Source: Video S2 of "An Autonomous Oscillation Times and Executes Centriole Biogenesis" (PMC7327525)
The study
The authors film living syncytial Drosophila embryos, in which many centrioles duplicate in near-synchrony in a shared cytoplasm, to ask how the kinase Plk4 relates to the building of new daughter centrioles.

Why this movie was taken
To follow Plk4 and centriole growth together in one embryo. The embryo lacks normal Plk4 and carries two copies of Plk4-mNeonGreen and one copy of Sas-6-mCherry, each under its own promoter. Both channels are shown in grey, same field: top, Sas-6-mCherry, a cartwheel component built into the base of growing daughter centrioles and used to monitor their growth; bottom, Plk4-mNeonGreen. The bright dots are centrioles. Spinning-disk confocal, maximum-intensity projection, bleach-corrected, background not subtracted; the methods give 17 slices 0.5 µm apart every 30 s. The printed clock runs from 00:00 to 10:00 min; printed labels give nuclear cycle 12 and the stage (interphase, later mitosis). Scale bar 10 µm.

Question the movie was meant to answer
How do the Sas-6 and Plk4 signals at centrioles behave over one nuclear cycle, and how do they relate to each other?

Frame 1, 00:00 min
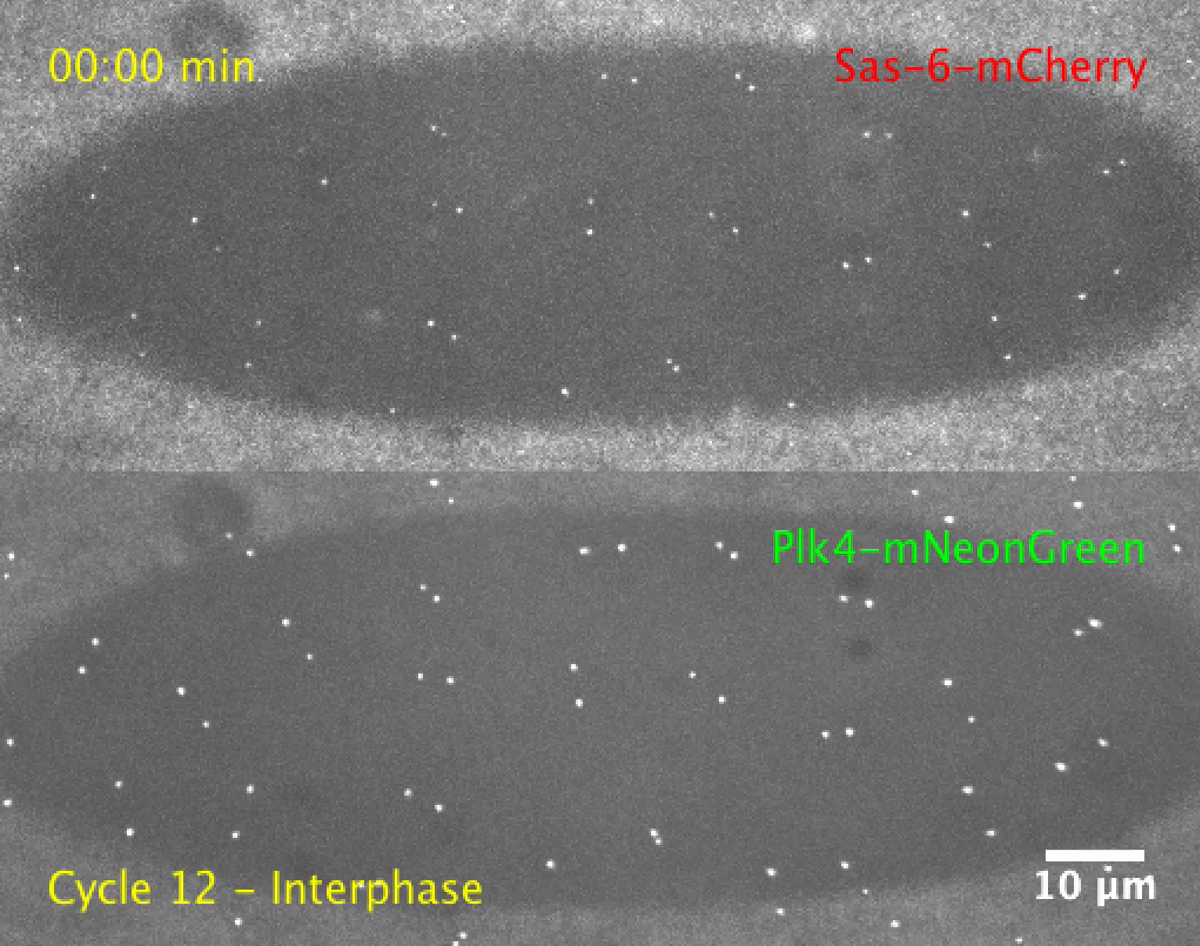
The embryo is a syncytium: many nuclei share one cytoplasm just beneath the surface, with no complete cell membranes between them. Their centrioles therefore run through duplication almost together, paced by the common cell-cycle machinery. In each cycle, the two centrioles at a spindle pole disengage and move apart, and each then acts as a mother. From other work, Plk4 gathers at one site on the mother's wall and, with Ana2, promotes recruitment of Sas-6, which builds the cartwheel at the base of a single daughter. The movie asks whether Plk4 rises and falls in step with that growth, using Plk4-mNeonGreen as the embryo's only functional Plk4 source.

The embryo is in interphase of cycle 12, and most centrioles have already separated. Most Plk4 dots lie in pairs, usually about 2–5 µm apart with one pair nearly touching, probably sister centrioles moving around an unlabelled nucleus. One dot has no partner within 9 µm and carries one of the strongest Sas-6 signals, so it may be a pair that has not yet parted. Plk4 is already concentrated at essentially all centrioles, so its loading began before filming. Sas-6 dots match the Plk4 pattern but are fainter and more uneven. Part of that signal probably comes from cartwheels retained in the mothers: in these embryos mother Sas-6 does not turn over (PMC5881511), so one frame cannot show how much daughter has been built.

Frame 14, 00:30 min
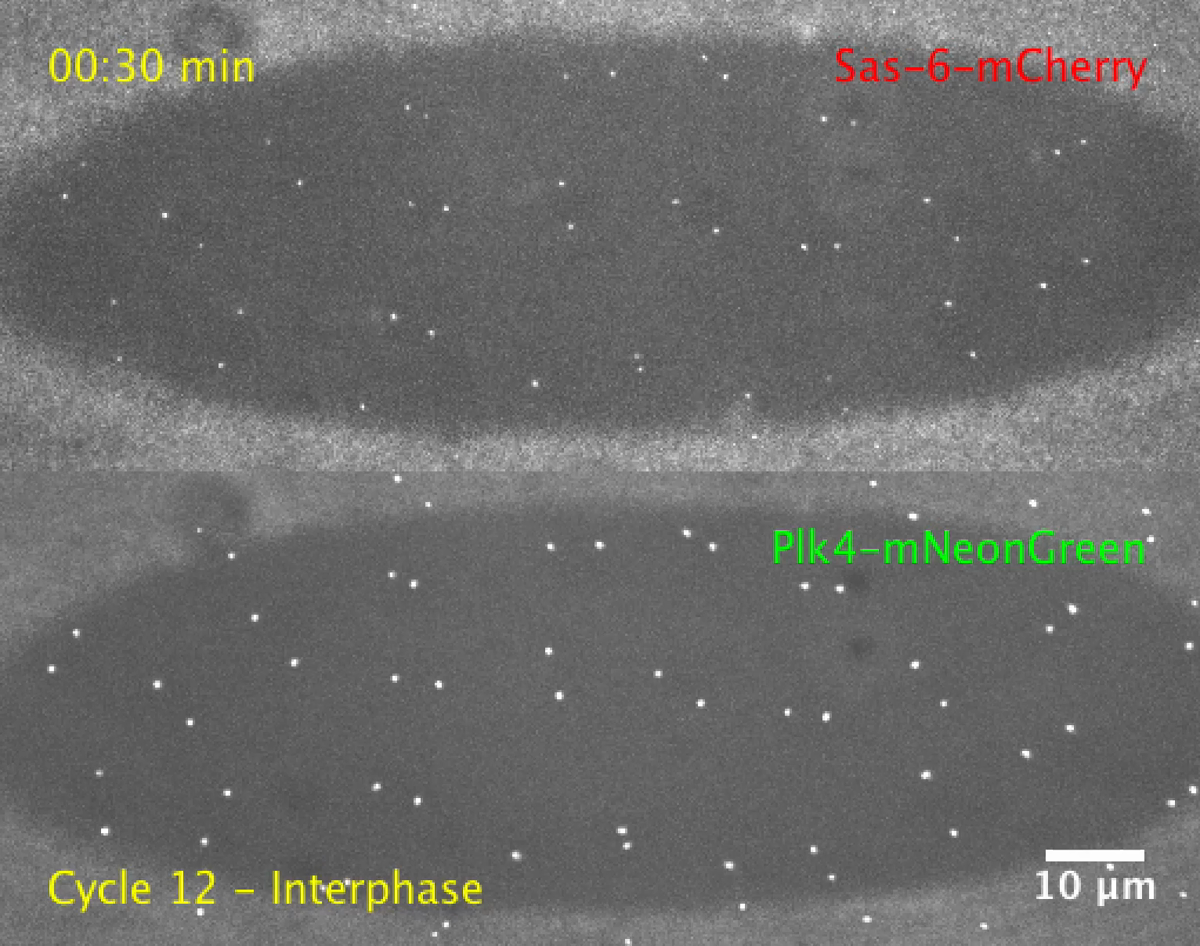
Sister centrioles are moving apart quickly and almost in unison. Nearly every Plk4 pair is about 1 µm wider than 30 s ago: one near the centre went from about 2.5 to 4 µm, and the tightest pair from about 1 to 1.6 µm. The smaller gap in that pair suggests it separated slightly later. In other work, microtubule motors, probably dynein among them, drive this movement, carrying sisters around the nuclear envelope toward opposite sides, where they can later organise the spindle poles. The whole array has also moved about 3 µm in roughly one direction past fixed dark marks, so the cortical cytoplasm is probably flowing as well.

The centrioles are still loading Plk4 as they travel: about four in five are brighter than 30 s ago, typically by a tenth. Sas-6 shows no matching rise, so better focus is not a likely cause. Sister pairs began with unequal Plk4, the stronger typically a third brighter, and that gap is already narrowing. The inequality may reflect older and younger mothers, because in these embryos the older one carries more of the Plk4 receptor Asl (PMC4046630).

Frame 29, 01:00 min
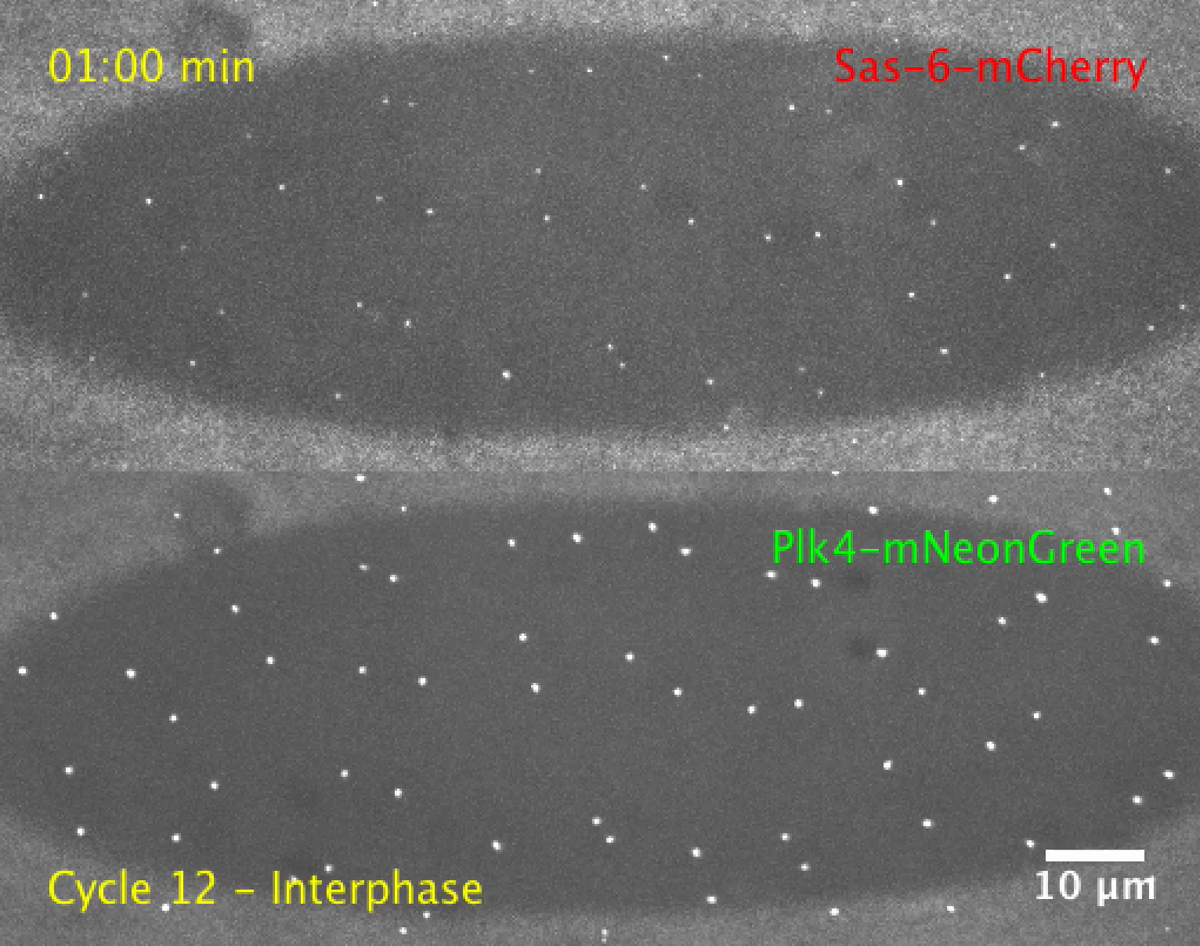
Sister centrioles are still moving apart around their nuclei, and the separation remains a shared but not identical process. Most pairs gain about 0.5–1.5 µm: the central pair goes from about 4 to 4.8 µm, and others now exceed 6 µm. The tightest pair reaches only about 2.3 µm, so it keeps its lag rather than catching up, as expected if it separated later and moves at a similar speed. The pairs point in many directions, so bulk flow alone cannot be stretching them; opposing motor forces on each sister's microtubules are the likelier cause. The whole array also drifts another 3 µm or so, which supports cortical flow or movement of the embryo.

Plk4 loading continues: about four in five centrioles brighten again, by a typical 7%. Since the first frame the fainter sister of a pair has usually gained more (about a third) than the brighter one (about a fifth), so sisters are becoming more alike, although clipping of the brightest dots exaggerates this. Younger mothers may be catching up. Sas-6 travels with Plk4 and shows at most a slight rise, so any cartwheel growth over this half-minute is too small to judge.

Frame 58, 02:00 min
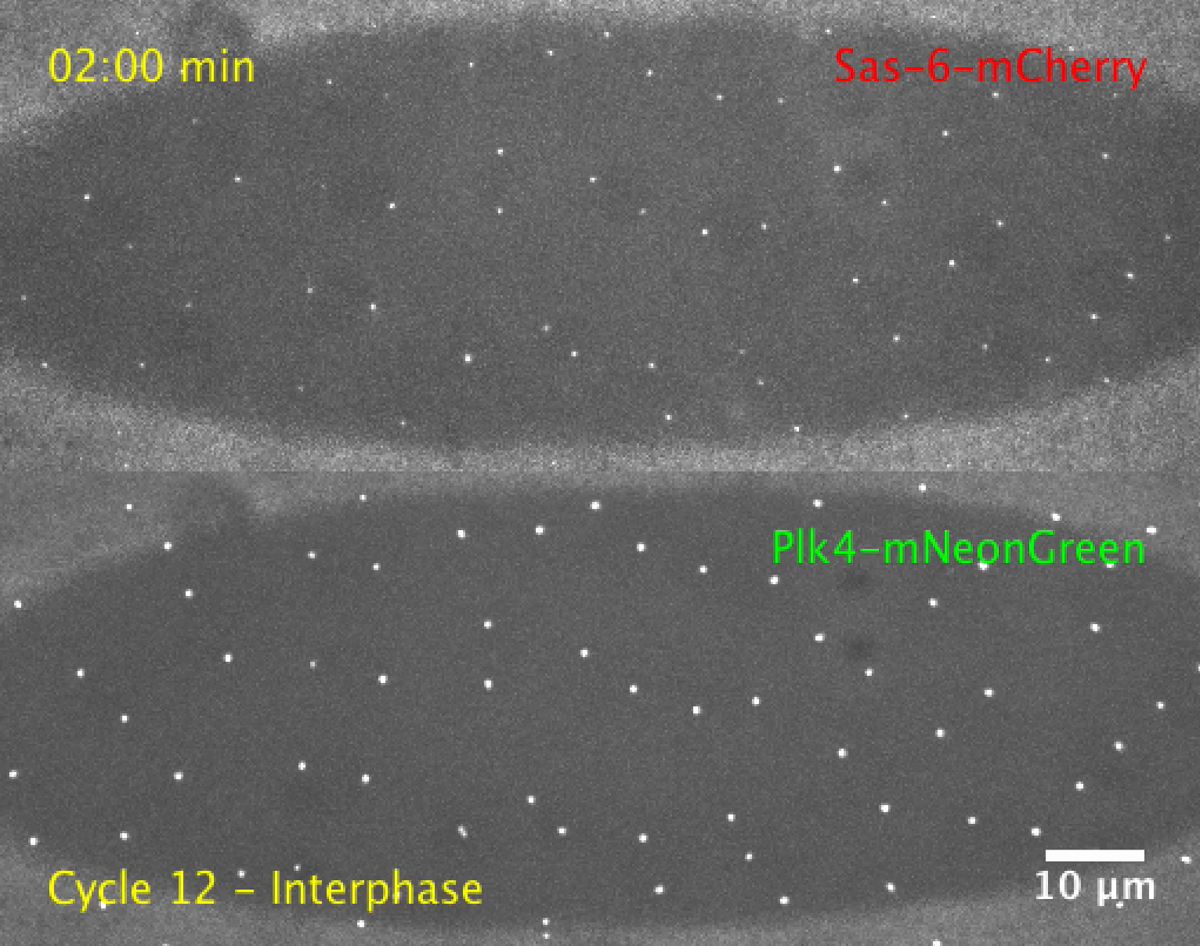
Sister centrioles are still separating, but the faster pairs are slowing as they reach about 6–8 µm. The central pair reached about 6 µm in the first half-minute and then held there. The latest pair kept moving, from about 2.3 to 4.4 µm, so it is now catching up as the leaders stall. This suggests a geometric limit: sisters probably slow as they approach opposite sides of a nucleus, where motor forces would balance, although no nuclear marker confirms this. In other work on prophase embryos, outward pull by cortical dynein is opposed by kinesin-14 and nuclear elasticity (PMC3069073). The array drifts another 5 µm in the same direction without disturbing the pairing. The dot that had no partner at the start now begins to look elongated, as if two centrioles lie side by side in it.

Plk4 is still loading, but more gently: about three-quarters of the centrioles brighten over this minute, by a typical 7%. One sister in a wide pair has dimmed while its partner has not, perhaps by moving in depth. Sas-6 is at most slightly higher, so separation is nearing completion while cartwheel growth is only beginning to be detectable.

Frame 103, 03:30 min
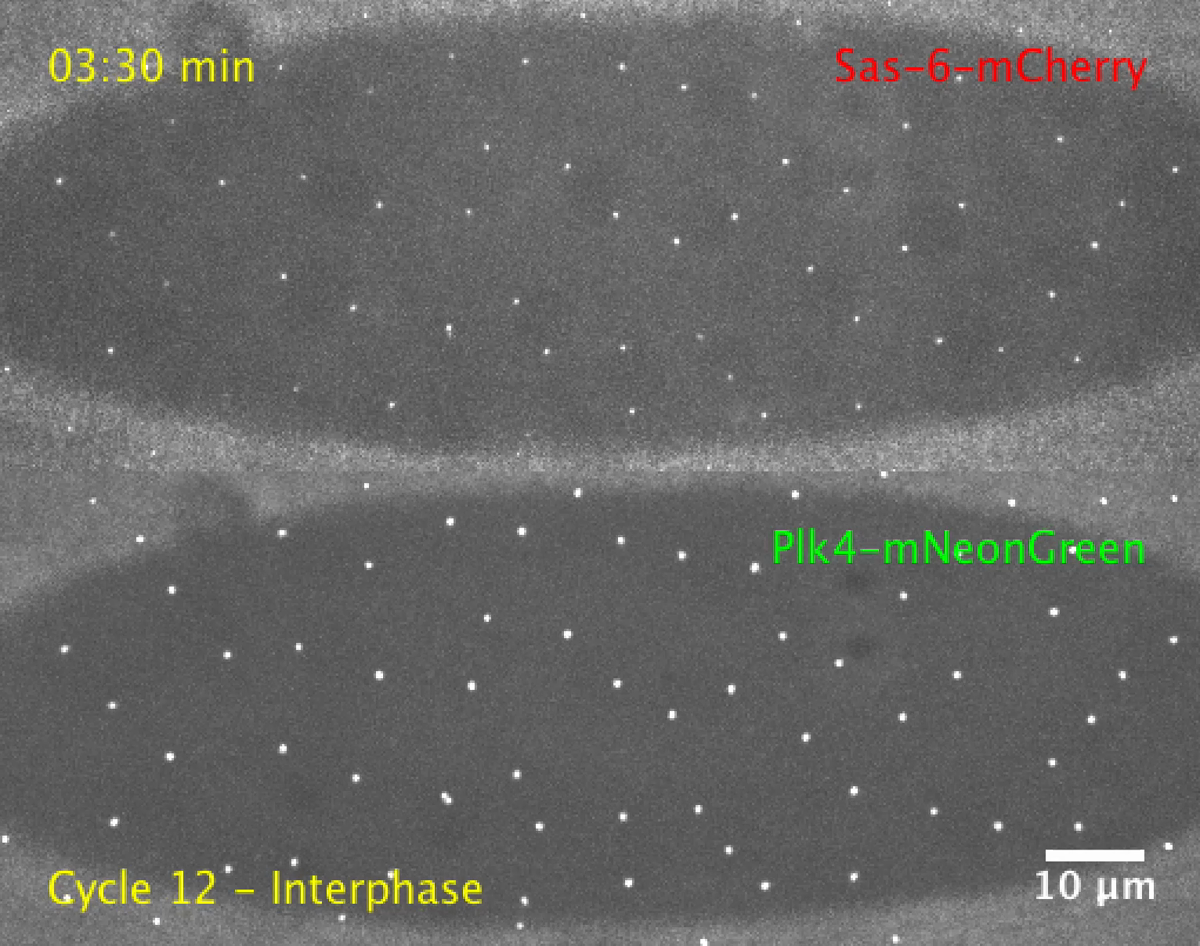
Centriole separation is giving way to a near-steady arrangement. Most sisters now gain only about 0.3–1 µm in 90 s, a few not at all, and most sit between about 6 and 9 µm apart. The late pair still moves, from about 4.4 to 5.8 µm, but has slowed as well. This fits the proposed geometric limit, with sisters probably held near opposite sides of each nucleus, at a spacing that varies from one nucleus to the next. The cytoplasmic drift also decelerates, almost stopping by the end of the interval. In other work, nuclear movements after mitosis likewise settle in early interphase.

Plk4 reaches its highest level here. Two-thirds of the centrioles gain a little more, and their average then levels off about 40% above the first frame, so loading is ending rather than reversing. The sister that dimmed earlier has brightened again, so a change in depth is likelier than lasting Plk4 loss. Sas-6 now rises across the population, with about two-thirds of dots stronger, by a typical 9%, and the dots have become more even. This is the first convincing sign that daughters are building cartwheels, and it comes as Plk4 peaks.

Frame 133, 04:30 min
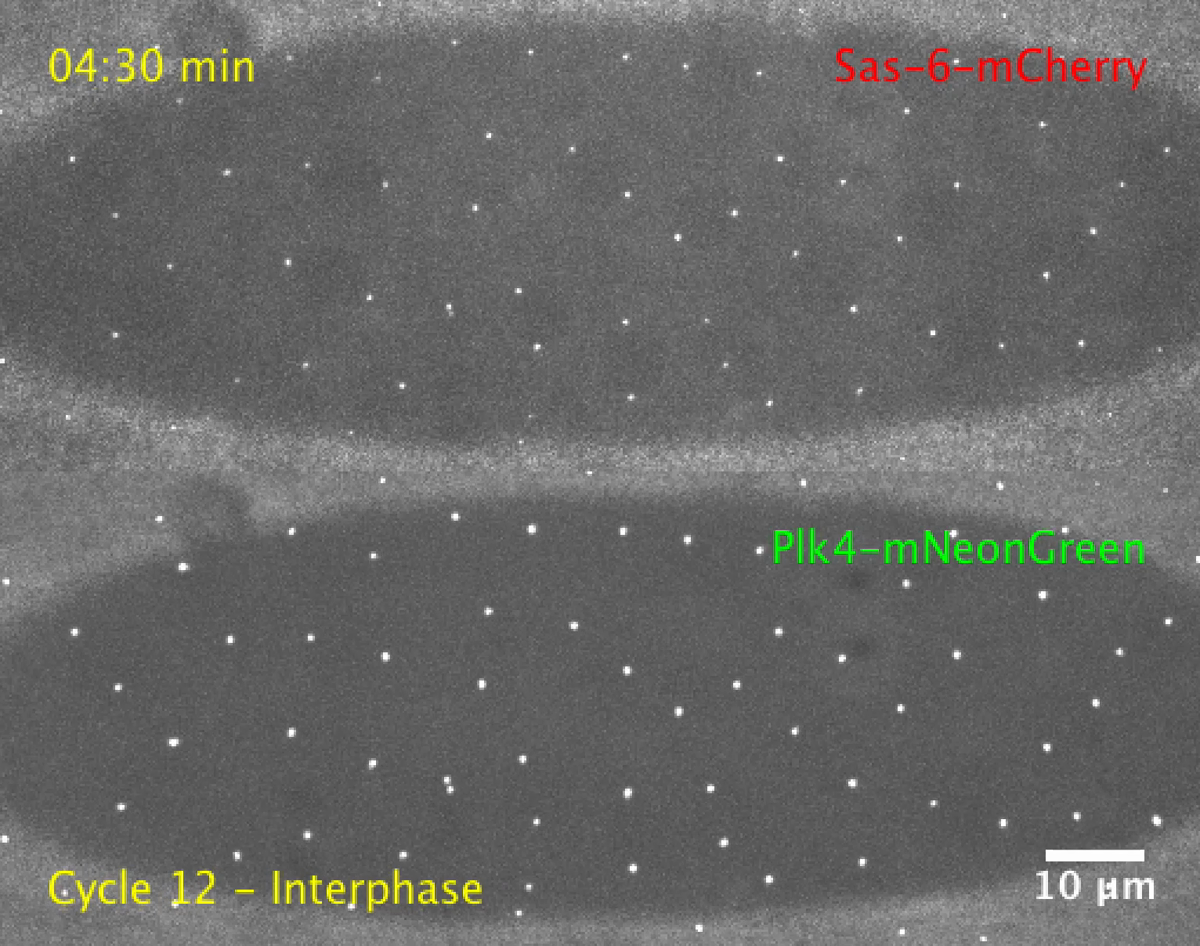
The sister centrioles are now holding a wide spacing, and their separation is nearly finished. The late pair closes most of its lag, going from about 5.8 to 6.6 µm, while the central pair scarcely changes. Typical spacing creeps only from about 7.1 to 7.6 µm, and pairs differ, as expected if spacing depends on each nucleus and how it is oriented. Centrioles at both ends of the field shift about 1–2 µm, mostly across the embryo, and those in the middle move less, so the cortex has not come fully to rest.

One almost fused Plk4 doublet resolves into two dots about 1 µm apart. It comes from the single dot that had no partner at the start and carried about twice the average Sas-6, so a sister pair that is very late to part fits better than neighbouring centrioles passing each other. Its two members are unequal in Sas-6.

Plk4 has reached a plateau, with slightly more centrioles weakening than strengthening and the average down only about 3%. Sas-6 keeps rising gently, by about 6%, and its dots are now the most even so far, which supports continuing cartwheel growth while Plk4 is no longer loading.

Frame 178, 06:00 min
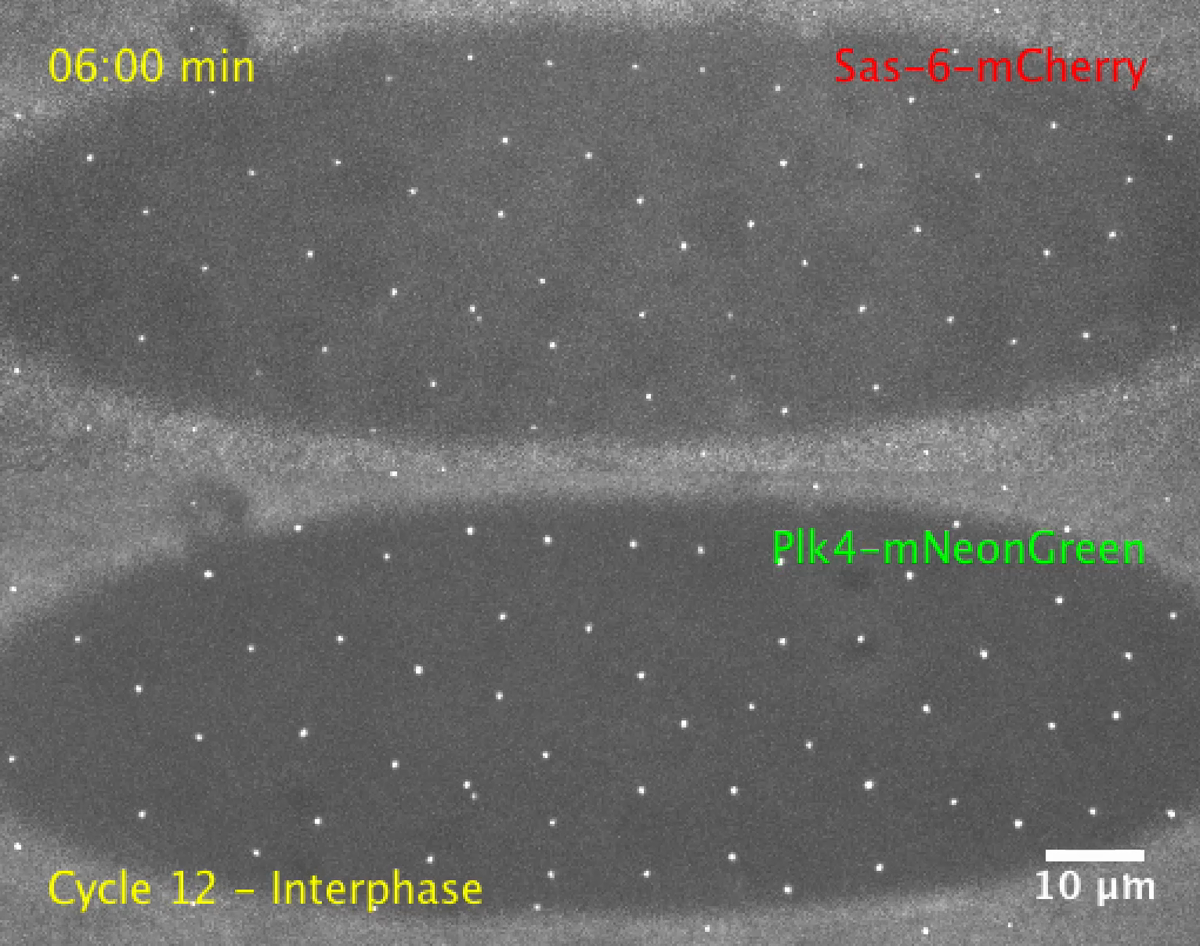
Plk4 is now leaving the centrioles while the embryo is still in interphase. Nearly nine in ten Plk4 dots are weaker than 90 s ago, typically by about a sixth, fading gradually across the field and most clearly in the last minute, though a few stay bright. Sas-6 stays level or slightly higher at the same centrioles, so sinking out of focus is an unlikely general cause. Plk4 is probably being released or degraded, perhaps after phosphorylating itself and its receptor Asl, as other work suggests, while Sas-6 already built into cartwheels stays. After a last small gain to about a third above its starting level, Sas-6 stops climbing, which suggests that cartwheel growth is ending as Plk4 starts to fall. In other work, growth in these embryos likewise stops abruptly in mid-to-late S-phase (PMC5881511).

Separation is nearly complete: typical spacing creeps only from about 7.6 to 8.0 µm, and the central pair from about 6.5 to 7.2 µm. Some pairs pivot, one by about 25°, as if carried by a turning nucleus. The array drifts about 1–3 µm along the embryo. The odd doublet opens only from about 1.1 to 1.4 µm, much slower than early sister pairs, as if its two centrioles are still held together.

